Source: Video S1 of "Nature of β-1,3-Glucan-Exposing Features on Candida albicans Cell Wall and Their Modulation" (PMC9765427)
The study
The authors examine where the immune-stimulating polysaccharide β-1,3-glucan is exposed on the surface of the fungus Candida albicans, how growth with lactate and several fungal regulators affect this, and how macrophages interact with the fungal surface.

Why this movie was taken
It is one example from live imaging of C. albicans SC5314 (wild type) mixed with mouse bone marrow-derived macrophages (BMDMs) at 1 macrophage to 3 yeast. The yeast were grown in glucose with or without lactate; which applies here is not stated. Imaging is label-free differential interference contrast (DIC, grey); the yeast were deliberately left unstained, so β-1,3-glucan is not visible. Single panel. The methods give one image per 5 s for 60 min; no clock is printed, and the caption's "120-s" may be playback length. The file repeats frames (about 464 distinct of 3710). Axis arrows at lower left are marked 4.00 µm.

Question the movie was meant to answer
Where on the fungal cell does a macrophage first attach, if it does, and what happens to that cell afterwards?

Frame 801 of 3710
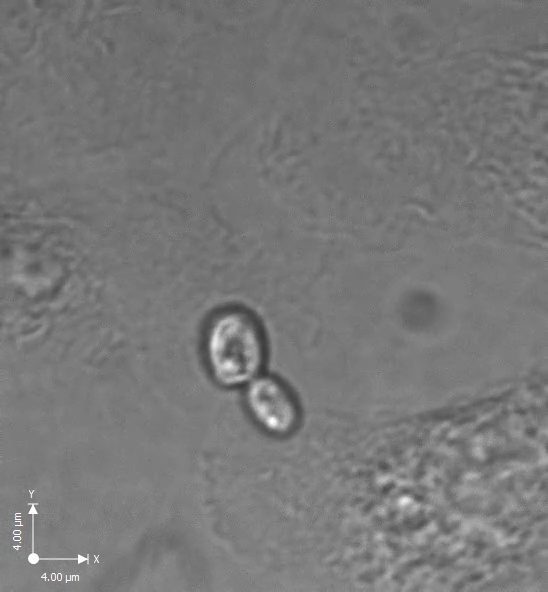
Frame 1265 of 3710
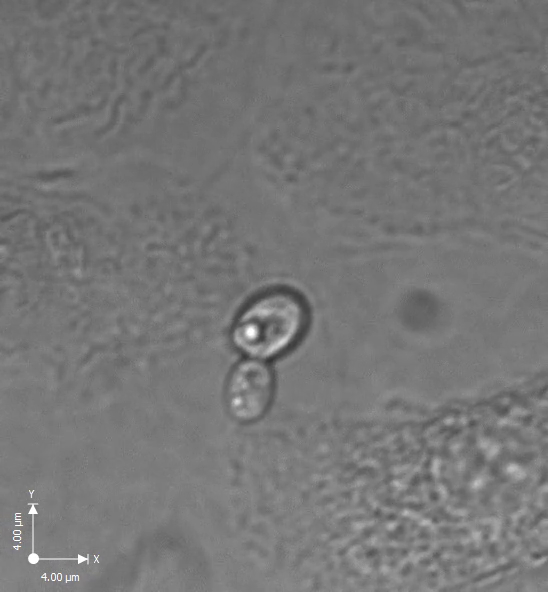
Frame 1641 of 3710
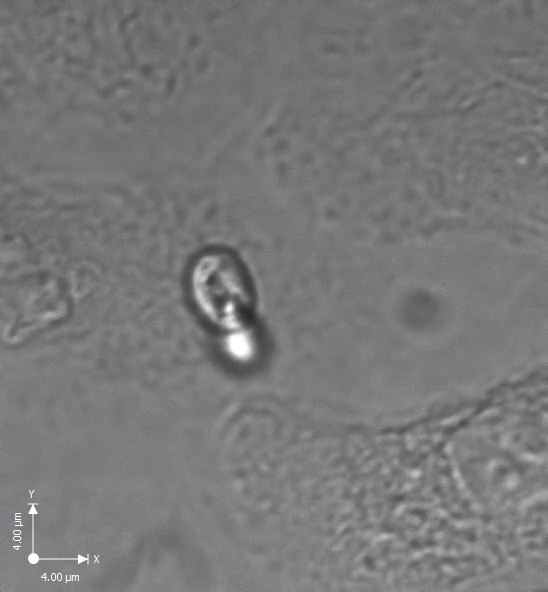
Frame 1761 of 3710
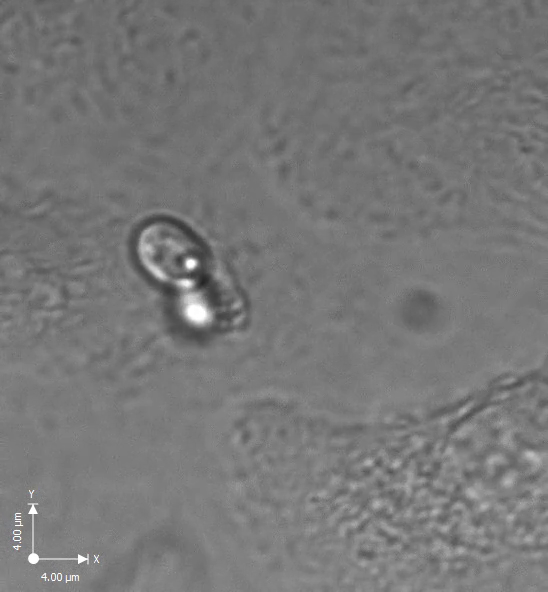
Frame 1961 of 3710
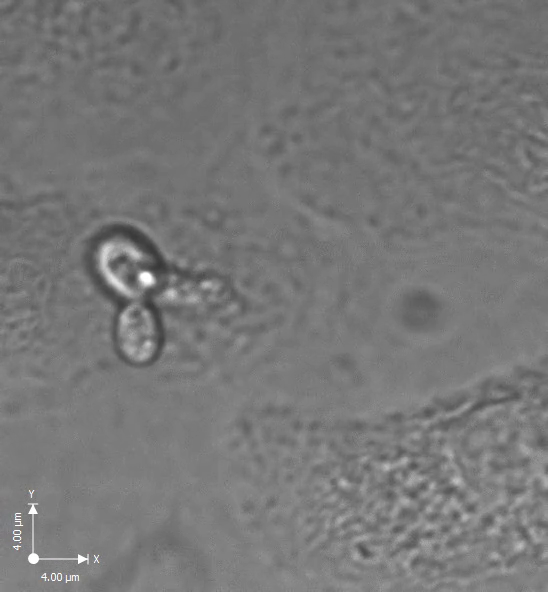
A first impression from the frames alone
A hidden pivot at the neck shoulder may precede the visible tether by about 4-6 min. Seen: from about frame 1165 to 1588 the pair swings by more than 100°, and the daughter and mother centre shift by several micrometres. The granule beside the shoulder stays within roughly 1 x 1.5 µm across the sampled frames. This is the same shoulder that later carries the membrane lobe. Inference: an invisible, swivelling adhesion may form well before the lobe at frame 1694, about when the thin macrophage spreads under the pair. Caution: the granule lies near the pair's centre of mass, so free rotation would also leave it fairly still. My rough estimate of the centre of mass wanders about twice as far as the granule.

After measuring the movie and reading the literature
Yeast swivels on one spot before being engulfed
In one filmed case, a budding yeast pair stopped drifting and swung for several minutes about one spot on the mother cell, on the side where a macrophage later visibly took hold, so a small flexible attachment probably formed before it could be seen.

What holds the yeast was not imaged, and the one other movie with macrophages did not repeat the pivot (0 of 1 pair). My attempt to tell a macrophage anchor from a glass anchor was uninformative, because the nearby texture barely moved. The claim below is for one pair.

Before a macrophage visibly grasps this yeast pair, the pair already behaves as if pinned at one place. I followed mother, daughter, neck and granule and asked which point of the rigid pair moves least. From frame 1163 to 1604 orientation covers about 150 degrees. The daughter wanders 2.3 um rms and the pair centre 1.2 um, but a point on the mother's shoulder only 0.5 um. It lies at the wall, about 1.1 um outside the granule and 2.2 um from the pair's centre. The first reader's caution, that the granule is near the centre of mass, therefore does not explain it. Both halves and five axis definitions agree.

Drift with rotation can mimic a pivot, and earlier windows do give false ones on the opposite side, in 140-600 even in short-step fits. From 350 to 1160 short-step fits put the turning point near the pair's centre; after 1163 they put it on the shoulder, and the coupling of translation to rotation reverses sign. Surrogate paths are rarely as still over the whole window (P = 0.02 and 0.004), although each half alone is marginal against pre-capture steps (about 0.05). Onset takes a few images: 2.1 um from the site at 1142, 0.6 um at 1170.

The site is not perfectly fixed. It creeps about 1.2 um while the stage is still, as a compliant or moving anchor would. A bright dot appears outside the shoulder at about 1492-1506, and a ruffling lobe by 1646. Contact is thus visible earlier than the first reader thought, but the swivelling still leads the dot by about 41 images (3-5 min) and the lobe by 60 (5-8 min). Fine texture rises near the site, but not specifically enough to date the arrival of thin membrane.

Seen: the off-centre pivot, its sudden onset, and the later dot and lobe. Inferred: that the anchor is the macrophage and a single flexible adhesion. Untested: receptor, glucan and cause.

The paper reports attachment at the mother's bud scar and times engulfment from first attachment; I found no swivelling phase. The nearest opened work shows filopodia holding bacteria before a lamellipodium forms. What remains new is one label-free kinematic case in yeast.

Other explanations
1. Free rotation about the centre of mass or drag (the stated refutation): about 4%. For: the granule is near the centre. Against: still point 2.2 um off the centre, bootstrap y above 2.0.
2. Drift correlated with rotation giving a virtual pivot: about 8%. For: position fits in earlier windows also give off-centre points (y -2.3 to -4.4, opposite side; rms 0.48-0.71), and in 140-600 even lag-1/2 fits do (y -1.2, -1.8). Against: fits return near the centre in 350-1160 at lag 1-2, then stay on the shoulder after 1163.
3. Sticking to glass, debris or secreted matrix, with the macrophage arriving later at the same place: about 20%. For: no membrane label; texture test uninformative. Against: site creeps; visible membrane first appears at this shoulder.
4. Tracking or focus artefact: about 3%. Against: granule and contour axes agree; overlays checked.

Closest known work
Nearest, opened (passages): PMC3791455. Macrophage filopodia hold E. coli long enough for a lamellipodium to protrude at the contact (DIC every 3 s). Same: a small hold precedes membrane protrusion. Differs: bacteria stuck to a surface, filopodia visible, no swivelling measured in passages read. Left as new: a kinematic, label-free sign of point capture on a yeast before membrane is visible, in one cell.
PMC9765427 (source, opened): same movie, attachment at bud scar and engulfment; no pivot.
PMC6032007 (opened, passages): receptor-expressing cells capture and tether beads by filopodia before cups; no pivot measurement.
PMC3305454 (opened, passages): C. albicans engulfment timed from visible contact (6.7 min wild type).
PMC8053999 (opened, passages): macrophages anchor and fold hyphae; later stage.
PMC7923000 (abstract only): Dectin-1 and DC-SIGN at Candida contacts.

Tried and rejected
Pair centre, neck and granule as the pivot: rejected; the minimum lies outside the granule. Position fits alone: rejected, because drift gives false pivots earlier; step fits used as well. Granule detection failed between about 760 and 1160 (a check plot), so the granule was not used there. Duplicate detection failed from compression noise; grouped by 8 frames. Mother/daughter labels swap after about 1650; later fits dropped. Texture-flow test of glass versus macrophage: uninformative. Lamella arrival by texture: confounded by halo and not specific in time. Movie S2 replicate: no polar pivot. First surrogate run crashed and was rerun.

